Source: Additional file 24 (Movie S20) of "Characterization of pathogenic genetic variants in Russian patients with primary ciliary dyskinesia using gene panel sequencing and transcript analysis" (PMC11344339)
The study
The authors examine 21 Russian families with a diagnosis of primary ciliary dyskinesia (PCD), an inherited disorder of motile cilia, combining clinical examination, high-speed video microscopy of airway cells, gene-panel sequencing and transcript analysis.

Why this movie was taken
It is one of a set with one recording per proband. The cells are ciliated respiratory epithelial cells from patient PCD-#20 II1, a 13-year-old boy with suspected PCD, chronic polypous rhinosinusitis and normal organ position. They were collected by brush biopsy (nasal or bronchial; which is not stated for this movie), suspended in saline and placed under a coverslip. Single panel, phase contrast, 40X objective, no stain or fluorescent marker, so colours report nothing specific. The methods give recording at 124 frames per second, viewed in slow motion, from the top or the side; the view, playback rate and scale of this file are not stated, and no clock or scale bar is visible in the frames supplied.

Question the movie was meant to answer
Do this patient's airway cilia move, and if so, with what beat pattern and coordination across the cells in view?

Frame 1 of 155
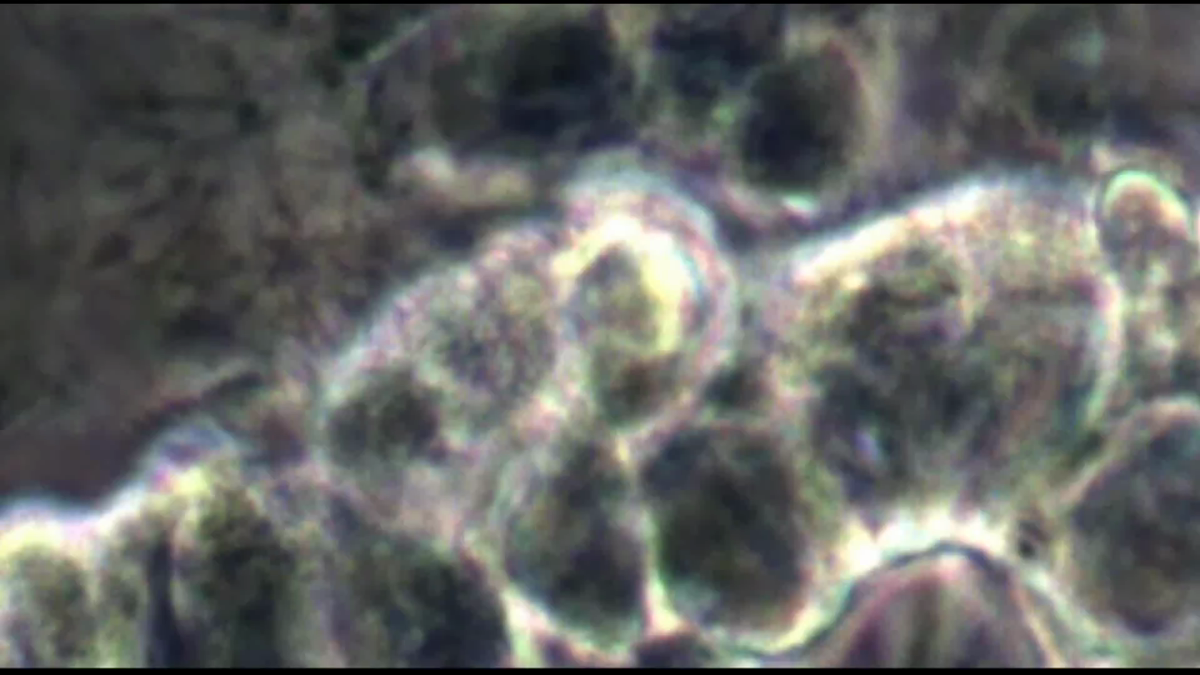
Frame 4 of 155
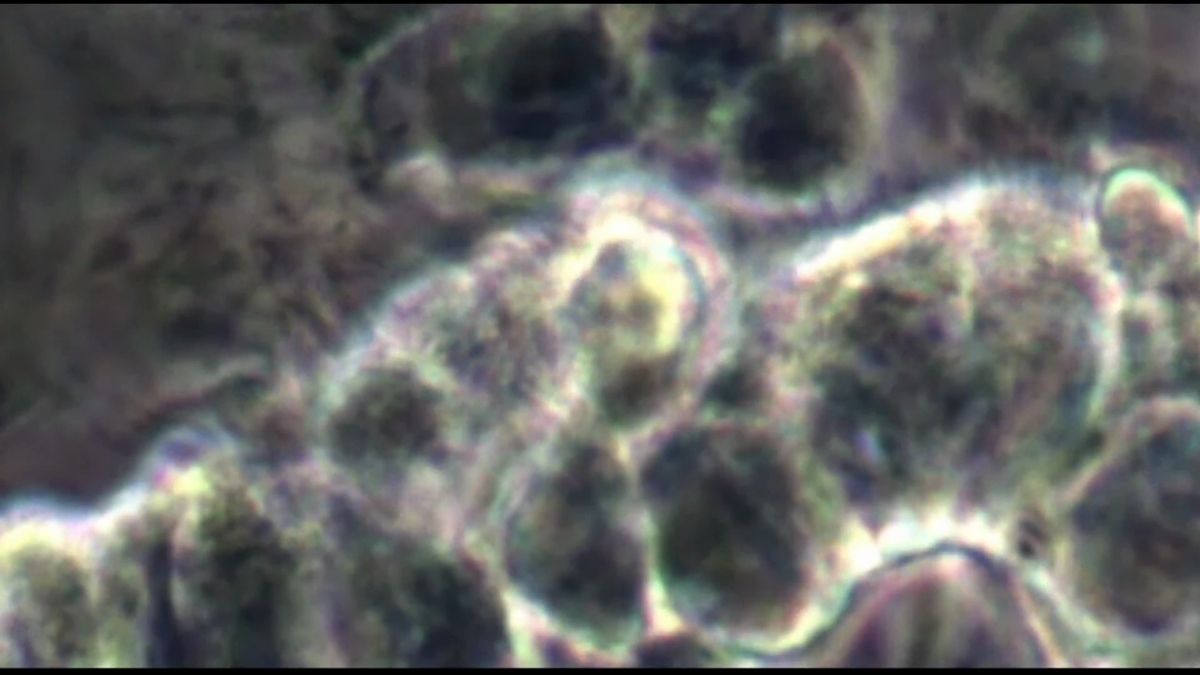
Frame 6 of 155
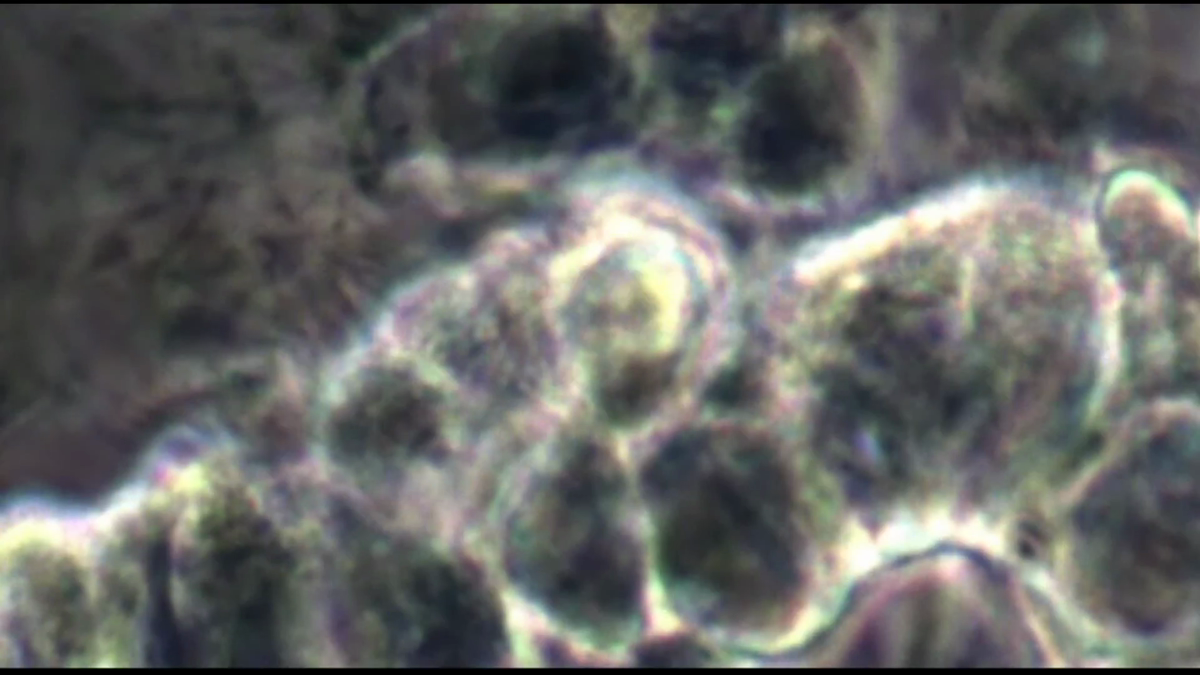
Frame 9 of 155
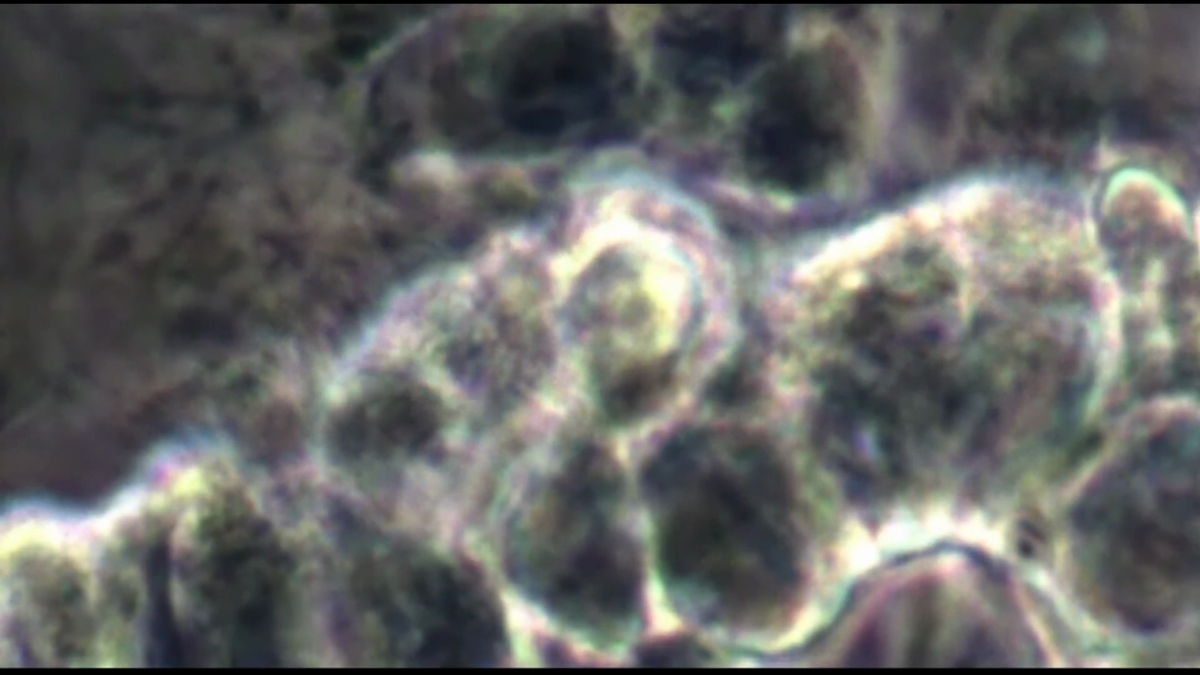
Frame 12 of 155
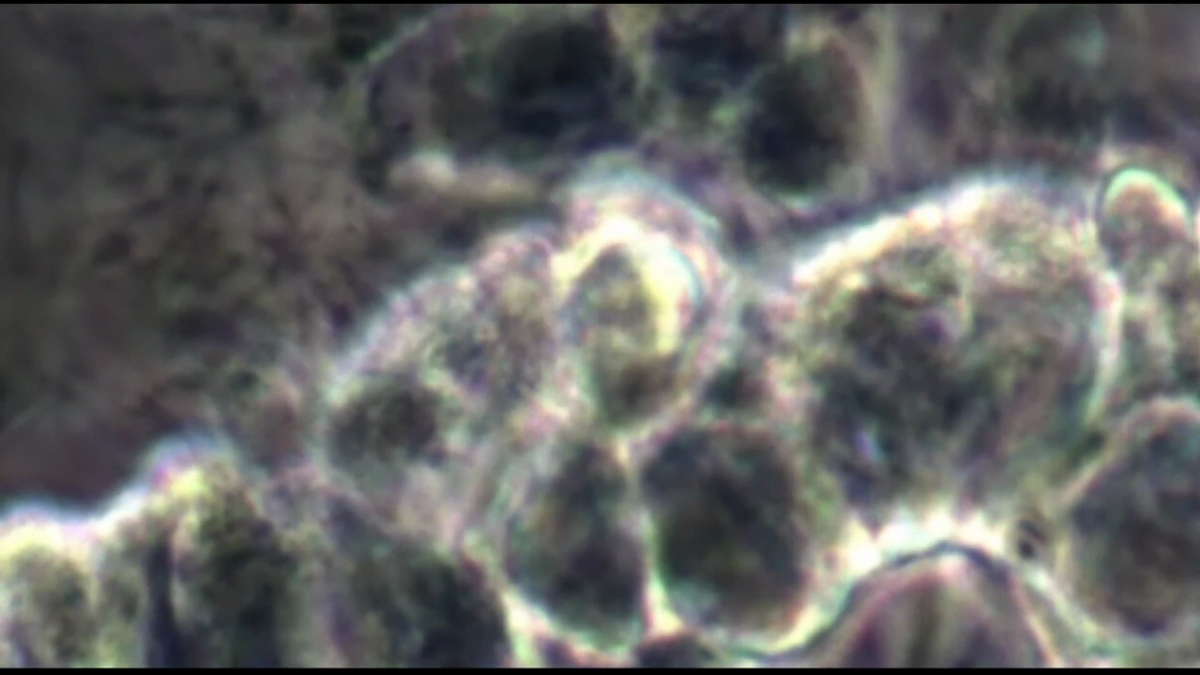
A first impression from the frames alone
A mosaic of beat rates within a few cell widths. Seen: neighbouring patches repeat at very different rates, about 1.3-1.4 Hz in the notch, about 9 Hz around the cap, about 5 Hz over the domed crest and about 13 Hz on the domed face (notes' estimates, dependent on the file's time base). Inference: temperature and saline are shared, so they cannot alone explain a nearly tenfold spread. Cell-by-cell differences in injury, energy state, maturity or mucus load are more likely. A germline axonemal defect can vary between cells, but this spread does not point to one gene or to uniform immotility.

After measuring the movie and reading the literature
Neighbouring airway cells beat at different rates
In one recording from one boy, patches of airway cilia a few cell widths apart beat at different steady rates, about threefold apart where this can be tested and about tenfold if one slow tuft seen for only two beats is included; the authors already call this "mosaic" motility, and healthy children's samples also vary widely.

What could not be tested comes first: why the rates differ, whether they would converge after washing or warming, and whether the slowest tuft stays slow, since it is seen for only two cycles in one movie. The file also has no clock; rates assume 124 frames per second.

The clump contains ciliated patches that do not beat together. In a block test, 87 of 133 active blocks had a dominant rate that agreed between the two halves of the movie; 24 of these sit at the search floor or on a harmonic. Of the 63 left, 44 beat at about 9-11 Hz (the cap and surrounding cell), 9 at about 12-13 (mainly the right rim), 5 at about 16 (the domed face) and 5 at about 5-6 (shafts over the crest). That is a tested spread of 3.3-fold, with most of the area at a common rate. The notch tuft adds a slower member: its separate shafts fold, sweep up and stay erect, repeating after 77 frames, about 1.6 Hz. With it, the spread is about tenfold, as the first reader said.

Some measurements cut against a tidy picture. A patch near 8 Hz did not hold between halves and is dropped. The cap zone drifts from 11.0 to 9.6 Hz rather than keeping one rate, and the rim changes by about 1 Hz. Of 34 blocks with slow peaks, 26 lie outside the tuft, many on cilia-free edges rocked passively. Cell borders were not traced.

Elsewhere, a spread appears in 2 of 5 other probands (#14 clearly; #16), and ambiguously in #21, where 5 and 9-10 Hz may be harmonics; #19 is narrow and immotile #10 gives no blocks. #14 is as wide as the tested range here, so this boy is not special.

Side-by-side differences cannot come from shared bulk temperature or saline, so that part of the reader's inference stands. The list of causes is untested. The spread does not argue against a gene: a DNAH11 patient was highly heterogeneous. Nor does it need one: healthy children's slowest edges beat at 2.3-10.4 Hz and their fastest at 7.3-24.3 Hz.

The source paper already says 'mosaic changes in cilia motility' for this movie; the figures opened do not plot it. What remains new is a set of numbers for one recording. Real, ordinary in kind, low interest.

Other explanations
(1) Primary genetic defect expressed unevenly between cells. For: suspected PCD; a DNAH11 patient had 'highly heterogeneous frequency and pattern', 12.7 +/- 4.5 Hz (PMC12984594); ZMYND10 proband #14 shows a similar spread. Against: panel negative for this boy, weak evidence only; most of the area beats at 9-11 Hz. About 0.3, untested. The spread can neither point to nor exclude a gene. (2) Local load or crowding in the notch. For: the slow tuft sits in a crevice, strokes about 3x slower with long holds. Against: no strand of mucus seen. About 0.3 for the notch, overlapping with injury; untested. (3) Overlap, rocking or harmonics. For: 26 slow blocks lie outside the tuft, crest peaks are mixed, notch 3.2 Hz is a harmonic. Against: 11, 13 and 16 Hz are not integer-related and are half-stable. Under 0.05 for the whole mosaic. (4) Aliasing making the notch falsely slow. Against: resolved held postures and progressive sweeps. About 0.03; the file's frame rate is not stated.

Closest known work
Nearest: PMC7545929 (passages opened): healthy Chinese children, nasal brushings; 'cilia were found to beat at different frequencies within each sample', lowest edge means 2.3-10.4 Hz, highest 7.3-24.3 Hz, about 20% of edges dyskinetic. Same: wide within-sample spread. Differs: between edges, not patches in one field. PMC12984594 (passages opened): DNAH11 PCD patient, highly heterogeneous frequency and pattern; differs: gene found, no map in passages read. PMC10394421 (passages opened): per-pixel frequency maps and within-field scatter in cultures; same method idea. PMC10827508 (passages opened): polyp and turbinate mean CBF equal (7.83 vs 7.47 Hz); no within-field map. PMC8305583 (passages opened): measurements below 7 Hz or too heterogeneous discarded. PMC7700393 (abstract only): damage, infection or inflammation confounds fresh samples. Left as new: only the numbers and patch map for this one recording.

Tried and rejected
Cuts or repeated frames (none). Whole-field rocking: explains cilia-free slow edges, not the fast patches. The 8.2 Hz face patch, dropped after the half-movie test. 'This boy is the widest of the six': dropped, true only with the two-cycle tuft; #14 matches the tested range. Pure pauses with normal strokes in the notch: rejected, strokes are slower too. First pass on other movies was swamped by scene cuts, redone per scene. Uninformative: background speed trace and the single-pixel noise simulation, whose peak picks were noise-dominated (SD 6.5 Hz), so no single-pixel rate is relied on. Ten literature searches found no better match.

